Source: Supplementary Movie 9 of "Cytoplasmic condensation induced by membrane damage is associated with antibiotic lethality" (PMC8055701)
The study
The authors treat Escherichia coli with bactericidal antibiotics of different classes, film single cells under the microscope, and combine this with physical measurements and bulk survival assays to study how the cells respond.

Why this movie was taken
It is part of a test of how a sudden change in external osmolarity affects antibiotic-treated cells. E. coli W3110 were grown in LB with 250 mM sorbitol, loaded into a microfluidic chamber, and treated there with ciprofloxacin (a fluoroquinolone, which perturbs DNA replication) at 10x the minimum inhibitory concentration. About 4 h into treatment the flow was switched to LB with drug but no sorbitol, a 250 mM hypoosmotic downshift intended to raise turgor. The movie covers the time immediately after the switch. Single panel, phase contrast, no fluorescent marker; the cell cytoplasm normally appears dark. Frames are 1 s apart; the file repeats images. No clock or scale bar is printed. The square and round fixed shapes are not identified in the paper.

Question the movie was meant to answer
Does the appearance or size of ciprofloxacin-treated cells change after the hypoosmotic downshift, in which cells, and does any change last?

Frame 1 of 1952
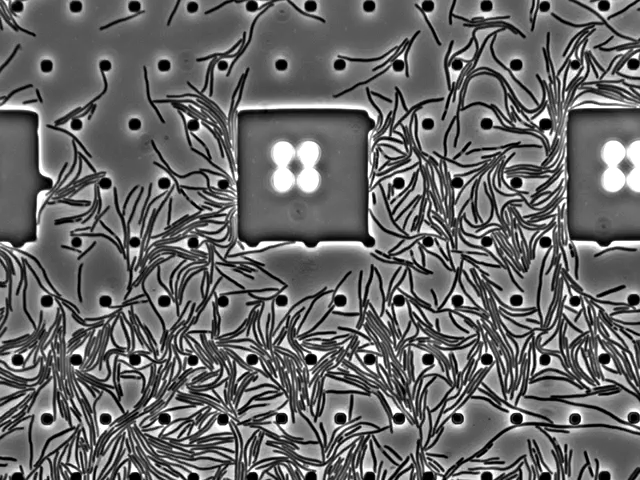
These E. coli have spent about four hours under ciprofloxacin, which traps DNA gyrase and topoisomerase IV on cut DNA. In other work, the resulting breaks switch on the SOS response, and SulA then blocks FtsZ ring assembly, so cells keep elongating without dividing. The population here fits that: many cells are long, smooth, often curved filaments, bundled side by side or draped around the chamber's fixed structures, with shorter rods among them.

Each cell is a pressurised compartment. Cytoplasmic solutes draw water in, the inner membrane holds the solutes, and the peptidoglycan wall and outer membrane carry the resulting turgor. Removing 250 mM sorbitol should drive water inward within seconds, stretching the envelope and diluting the cytoplasm. Intact cells can normally vent solutes through the mechanosensitive channels MscL and MscS; the test is whether drug-treated envelopes and membranes cope.

For now most cells look intact. Their cytoplasm is dense enough to appear dark in phase contrast, and I see no obvious bulges or widespread pale ghosts. Some rods and filaments are interrupted by short pale gaps between dark segments. These may be the abutting poles of separate cells, or places where cytoplasm has drawn back inside one envelope; the image does not resolve which. Cells inside tight bundles look greyer, probably because neighbouring halos overlap, so that alone does not indicate lost contents. Intact appearance does not establish viability, and this frame alone cannot show whether the downshift has reached the cells.

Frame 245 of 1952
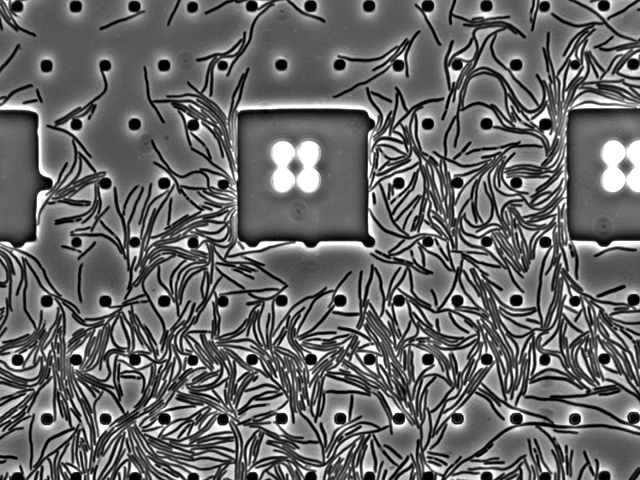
Over about the first minute, allowing for repeated images, the ciprofloxacin-treated cells keep their size and contents while a few begin to move. The width of well-separated cells stays within about 1% of its value in the first seconds, and none bulges, bursts or fades to a ghost. A 5% enlargement during the minute would have been detectable, so no large swelling unfolds here. The cells do not grey either; after the first couple of seconds they look slightly darker and crisper, which is a focus change.

Motion comes from loosely held cells. One filament beside a post in an open gap swings its free pole by about two cell widths, and near the end a short rod starts to drift away from the filament it lay against. Whole cells moving without changing width or darkness points to the surrounding medium pushing them, rather than to water entering them.

If the sorbitol-free medium has arrived, the envelopes are holding. In untreated E. coli, water enters within seconds and solutes then leave through MscS and MscL. Swelling completed before the first image, or a front that has not yet arrived, would both look like this.

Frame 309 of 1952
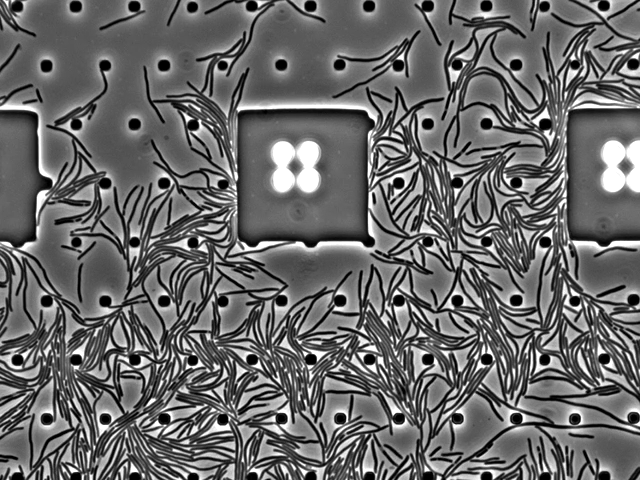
Loose ciprofloxacin-treated cells are carried through the medium over these roughly 16 seconds, while their size and contents do not change. In the open gap between posts, one short rod drifts most of its own length away from its neighbours, a nearby filament swings across the gap, and a group of rods fans out and turns. They move in the same general direction and stay dark and straight or gently curved as they go. A pulse of medium flow is the likely cause, since the cells are displaced whole and growth could not do this in seconds.

Cells held in bundles or against posts mostly stay put, with no new bulge, ghost or loss of contrast. A rod whose dark parts are separated by a pale gap swings as a single unit, so the parts remain joined.

The flow shows that liquid around these cells is moving, but not whether its sorbitol has gone. If the shock has passed, a swollen cell may already have settled after venting through MscS and MscL; if it has yet to come, nothing would be expected. Without a visible swelling step, the frames cannot separate the two.

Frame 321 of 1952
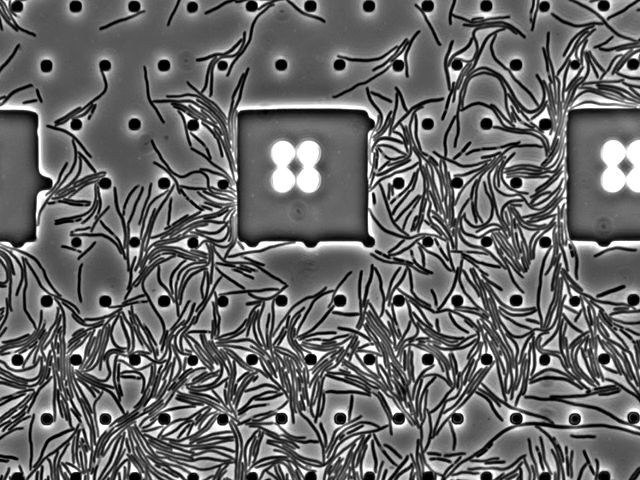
The ciprofloxacin-treated cells show no lasting change in size or density over these roughly three seconds. The loose rods in the open gap creep a little farther and keep turning, while bundled cells and filaments stretched between posts keep their places, and none bulges or turns into a ghost. All the cells go paler and softer for about two images and then largely recover, but the fixed posts soften at the same moment, so this is a slip of focus and not water entering and leaving.

An interval this short is still informative, because water crosses the E. coli envelope quickly and a burst cell could lose its contents within a second or so. If the sorbitol-free medium reached these cells now, any swelling was too small to resolve against the focus slip, and their inner membranes kept most of their contents in. The other possibilities, that the shock has already passed or has yet to arrive, remain open.

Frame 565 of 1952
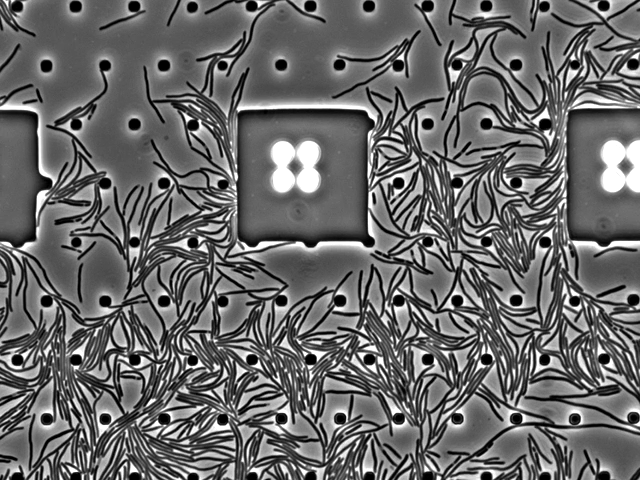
The ciprofloxacin-treated cells remain intact for about another minute, while the loose ones swing back. Within about 20 seconds the drifting rod returns to the filament it had left and comes to rest there at a new angle, and the filament and rods that had fanned across the gap fold back toward their bundle. One rod stays out in the gap and slowly turns. A push that reverses so readily is best explained by a passing change in medium flow, which moves cells without altering them.

Throughout, I can follow no cell through bulging, bursting or a lasting fade to a ghost, and the width of well-separated cells stays steady. More than two minutes have now passed since the movie began, so if the sorbitol-free medium arrived early, the envelopes have survived both rapid inflow and the period when a weakened wall might fail later. MscS and MscL may have helped by venting solutes, but phase contrast cannot show that.

Some packed cells also creep past one another by a fraction of a cell width. Slow elongation and slow flow could each do this; well-separated cells have lengthened by no more than about 1% so far.

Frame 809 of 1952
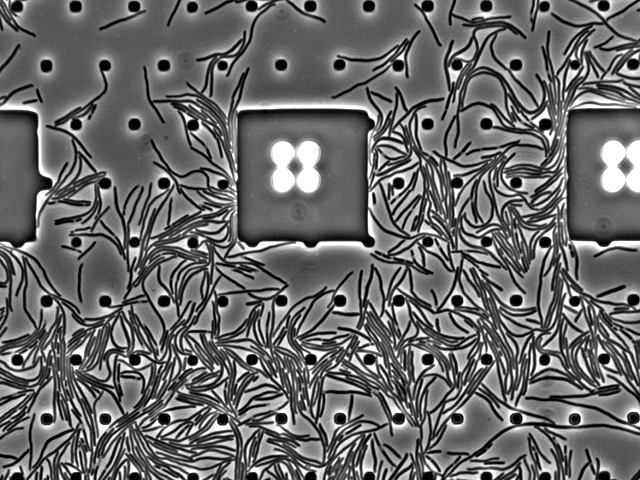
The ciprofloxacin-treated cells stay intact for about another minute, bringing the total to a little over three, but their packing is not frozen. In the dense layer below the large structures, a raft of parallel cells slips about one cell width along its neighbours, and other bundles shift slightly. Most isolated cells keep their places, and none visibly bulges, bursts or fades for good.

Integrity while sliding is the new information. If the downshift came early, neither a slow wall failure nor a gradual leak of dense contents has followed, even in cells rubbing past one another. That is plausible because ciprofloxacin attacks DNA rather than peptidoglycan synthesis, so these filaments probably built a continuous, load-bearing side wall as they elongated. In E. coli treated with beta-lactams, by contrast, the wall itself gives way.

Another possibility is that some membranes are already leaky to small solutes, which would blunt the osmotic difference and reduce swelling while large molecules stay inside. Phase contrast cannot tell these cells from well-sealed ones.

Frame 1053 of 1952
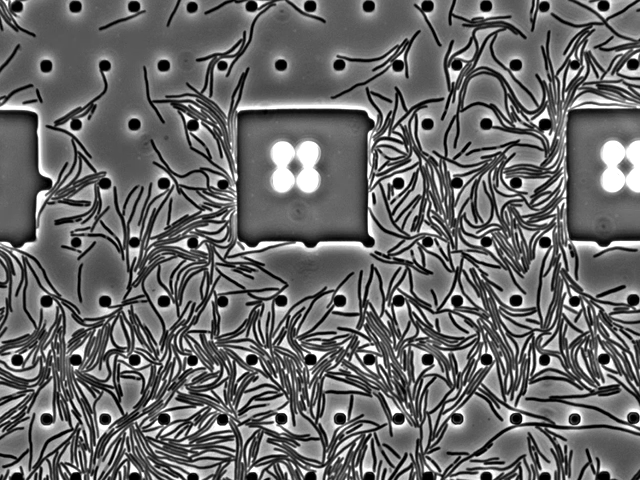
The ciprofloxacin-treated cells remain intact over about one more minute, a little over four minutes in total, while packed cells keep sliding. The raft of parallel cells in the dense layer slips a further two cell widths or so past its neighbours. I can follow no cell that bulges, bursts or turns into a ghost.

The accumulating time now allows a judgement on growth. Well-separated cells have lengthened by only about 1% since the start. In the same study's film of untreated cells, which are also shifted out of sorbitol, cell area rises by nearly a tenth over a comparable time. One filament near a large structure does better, extending its free pole by about 5% of its measured segment until it meets a neighbour. Elongation has therefore slowed greatly but not stopped everywhere, perhaps because damaged DNA no longer supports normal gene expression.

Such residual growth could supply the push that makes bundles slide, although slow flow could contribute. The cells still hold their dense contents, so arrested or nearly arrested growth here does not require lysis. Whether their membranes still hold small solutes and full turgor remains untested by these frames.

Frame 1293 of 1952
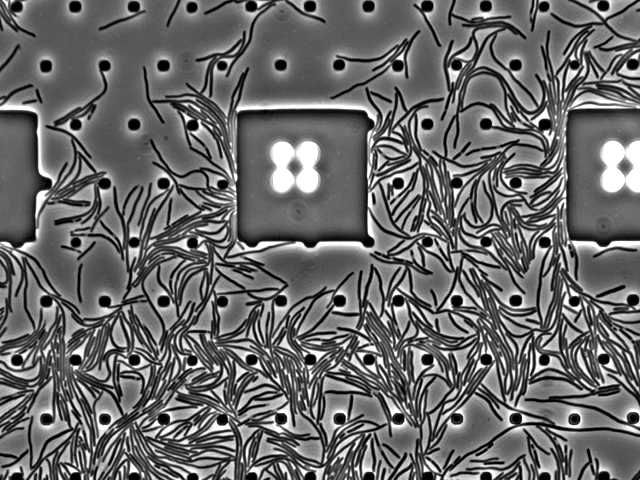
The ciprofloxacin-treated cells hold their size and density for roughly another minute, a little over five minutes in all. In the open gap a loose rod turns through a large angle and settles in a new orientation, and a long filament lying along the posts bows slightly away from its former line. Both stay dark and unbroken, so these are movements of whole cells. The sliding raft in the dense layer has slowed, and I can follow no cell through bulging or lysis.

The absence of narrowing is informative. In the same study's untreated film, cells narrow by about 5% over the first five minutes after the downshift, as expected when swollen cells release solutes and recover. The ciprofloxacin-treated cells change width by only about 1%, so they show no comparable recovery, perhaps because they never swelled as much.

A damaged membrane need not burst: it could leak ions and small metabolites, lose turgor, and let the cytoplasm contract inside the wall. No such contraction begins here. Cells that had already lost turgor before the switch could also stay unchanged, however, because an osmotic downshift cannot easily reinflate a compartment that no longer retains solutes. The steadiness therefore argues against new gross damage, without showing that every membrane is sealed.

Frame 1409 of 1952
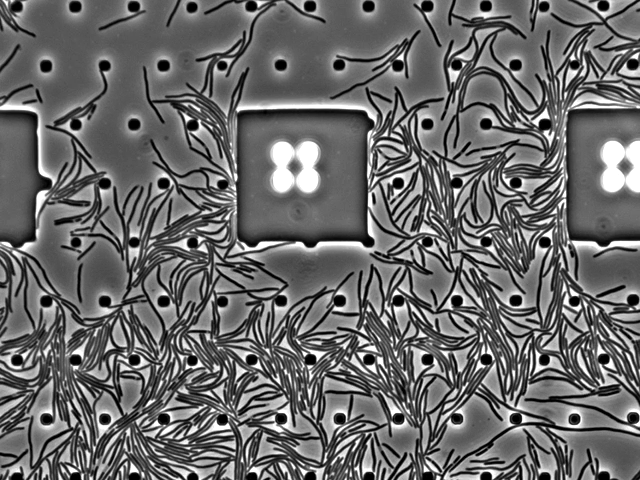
The ciprofloxacin-treated cells show no lasting change over roughly another half minute, nearly six minutes in all. Below the large structure, both the dense bundles and the single filaments reaching between posts keep their ends, width and dark cytoplasm. I can follow none that bulges, bursts or pales for good.

Long filaments fare no worse than the shorter rods beside them, as the mechanics would predict. In a rod-shaped cell, wall tension depends on turgor and cell radius, not on length, so blocking division makes a longer cell without loading each patch of side wall more heavily. Filamentation alone therefore need not make a cell fragile, provided the drug leaves wall synthesis working and the width steady. This comparison assumes that the sorbitol-free medium has reached the cells and that they still hold turgor, neither of which these frames can confirm.

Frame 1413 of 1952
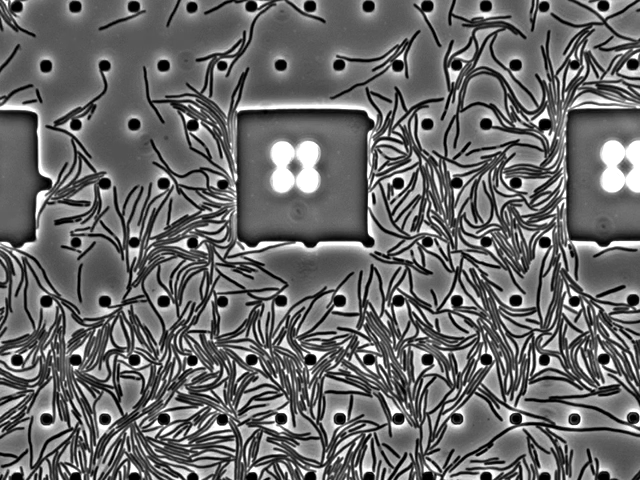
The ciprofloxacin-treated cells show no osmotic response over this interval of about one second. The filaments just below the large structure and those reaching between posts keep the same ends, bends and contacts, and none bulges, bursts or turns into a ghost. Cell outlines look marginally crisper, but the fixed structures and their surface marks shift in appearance too, so a small focus change explains this better than cytoplasm becoming denser.

The direction also matters: water entering after a downshift should dilute the cytoplasm and make it paler, not darker. A second is long enough for a rupture to empty a cell, so none of the cells I can follow failed abruptly here. It is too short to add anything about slow leakage, growth or recovery through MscS and MscL.

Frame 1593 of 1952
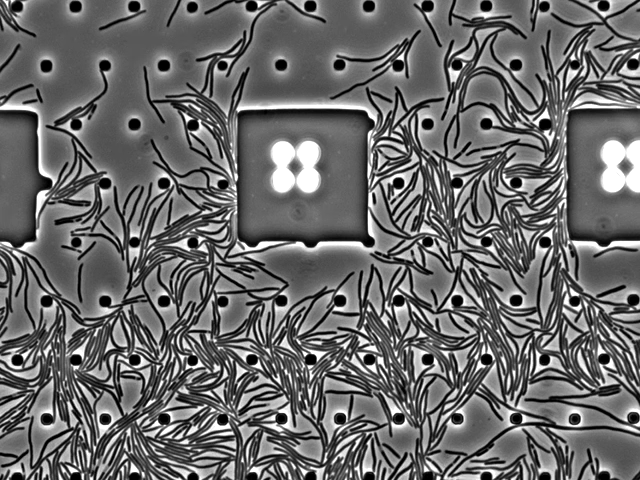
The ciprofloxacin-treated cells show no lasting change in width or density over roughly another 45 seconds, about six and a half minutes in all. The loose rod in the open gap swings round again to lie across it, and some packed cells below creep slightly, so a few contacts change. Filaments held between posts mostly keep their places, and I can follow none that bulges, bursts or fades.

The elapsed time now covers the slower part of a normal downshift response as well. In other work on untreated E. coli, fast swelling is followed by volume recovery as solutes escape through mechanosensitive channels, and large shocks can leave the cell slightly smaller than it began. The same study's untreated cells narrow by about 7% over a comparable time while they lengthen. The ciprofloxacin-treated cells stay within about 1% of their starting width, so a recovery of that size is absent. They may have swollen very little, recovered before the first image, or been too leaky to feel much shock. The cells I can follow show no delayed, catastrophic envelope failure.

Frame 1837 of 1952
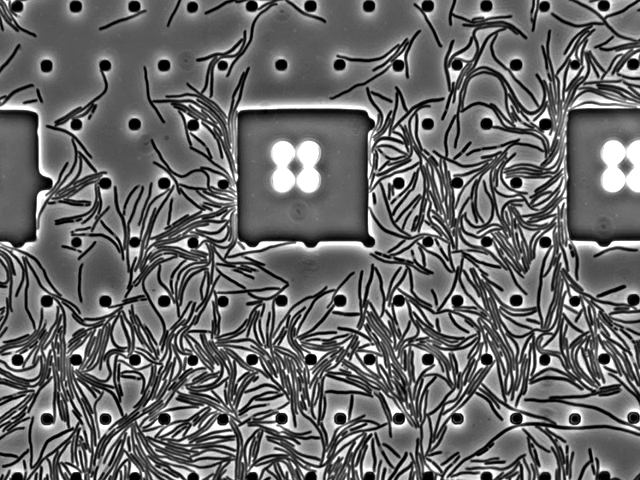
The ciprofloxacin-treated cells again show no lasting change in size or contents over about one minute, bringing the total to a little over seven and a half. The loose rod in the open gap tilts once more, and packed cells in the dense layer shift slightly, while most filaments between posts keep their places. I can follow none that bulges, bursts or fades.

One curved filament beside a post looks greyer than nearby cells without being buried in a bundle, and it stays that way throughout. It may have lost some contents earlier, or it may lie slightly out of focus; either way, it does not visibly lose more here.

Most cells therefore still hold enough protein and nucleic acid to look dense, so their envelopes have probably not torn widely. If the downshift reached them, any swelling was below what I can see or had already been reversed. That is compatible with intact walls venting solutes through MscS and MscL, but also with membranes already too leaky to build extra turgor.

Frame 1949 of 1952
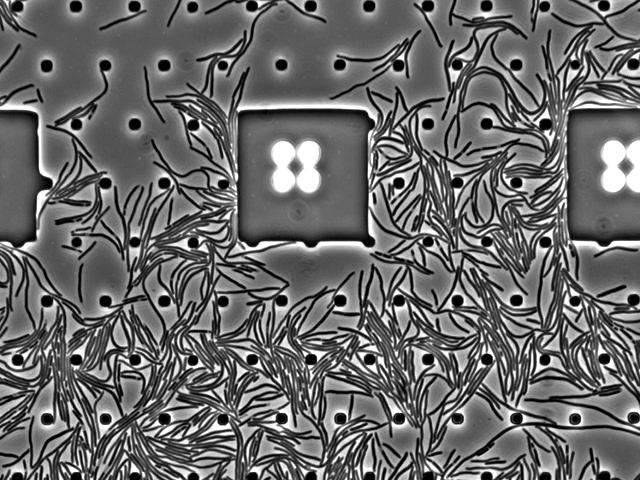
The ciprofloxacin-treated cells end the movie intact, with no visible change in size or density over the last half minute or so. Small movements continue: the loose rod in the open gap keeps turning, and cells wedged against a large structure shift by a fraction of a cell width. Most filaments between posts stay where they were.

Over roughly eight minutes, then, I can follow no cell that visibly swells, bursts, shrinks or pales for good after the downshift. The simplest reading is that the walls bear whatever extra turgor develops and the inner membranes keep their large molecules in, so four hours of DNA damage has probably not left most envelopes close to rupture. In the same study, untreated cells given the same downshift narrow and lengthen over a similar time; these do little of either.

The movie starts after the switch, so there is no pre-shock baseline, and swelling completed before the first image would be missed. A membrane leaky to ions would look the same, so survival of the envelope here says nothing firm about turgor or viability. A permeability dye and cell widths measured across the switch would help separate these cases.

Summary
Ciprofloxacin traps gyrase and topoisomerase IV on cut DNA. In other work, the breaks induce SOS, and SulA blocks FtsZ so that cells elongate without dividing. The long, smooth filaments present from the first frame fit this. Each cell is a pressurised compartment: the inner membrane holds solutes and the wall bears turgor. Removing 250 mM sorbitol should draw water in within seconds, and intact cells can then vent solutes through MscS and MscL.

Over about eight minutes, I could follow no cell that visibly swelled, bulged, burst, shrank or paled for good. The width of well-separated cells stayed within about 1% of its value in the first seconds. A brief paling at about 1.3 minutes affected the posts too and was a focus slip. Cells did move: loose rods and filaments drifted and swung back between about 0.8 and 1.6 minutes, probably in a pulse of medium flow, and packed cells slid past one another. Most envelopes therefore probably kept their large molecules and bore whatever turgor developed. MscS and MscL may have relieved the pressure, but phase contrast cannot show their opening.

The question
The movie answers partly. After the switch, I saw no lasting change in appearance or size in any ciprofloxacin-treated cell I could follow, whether long filament or short rod, isolated or bundled. Position and orientation changed in some; width and dark cytoplasm did not. In the same study's film of untreated cells, width falls by about 5% in five minutes while area grows, as expected for recovery from swelling. The treated cells show no comparable recovery. This argues clearly against widespread lysis, lasting loss of contents or a normal-sized swelling and recovery within the movie.

It does not exclude swelling of a percent or so, or swelling finished before frame 1, because no pre-shock image is included. Nor does it tell well-sealed cells that swelled little from leaky cells that could not swell. The frames do not show when the new medium arrived, and cells deep in bundles are hard to judge individually.

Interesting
First, short rods lie among long filaments after the same treatment. They may have stopped growing early, or differ in SOS induction or DNA damage. The length difference is clear, its cause a guess. An SOS reporter with lineage tracking from drug addition would test it.

Second, growth is slow but not absent. Well-separated cells lengthen by only about 1% in eight minutes, whereas area rises by about 15% in the untreated film over a similar time; one treated filament extends by about 5%. Packed cells meanwhile slide, one raft by several cell widths. Residual elongation may push them, or slow flow may. Length tracking before and after the switch, with a fluorescent D-amino acid to label wall synthesis and the flow briefly stopped, would separate these.

Third, some rods and filaments carry short pale gaps between dark segments from the first frame. Two that I measured in one chain neither filled nor widened, and a gapped rod swung as one unit. If a gap were space left by retracted cytoplasm in a sealed cell, the downshift should tend to refill it; the lack of change would fit a membrane that no longer holds solutes. The gaps may instead be abutting poles of unseparated cells. A membrane dye with a cytoplasmic fluorescent protein would decide.

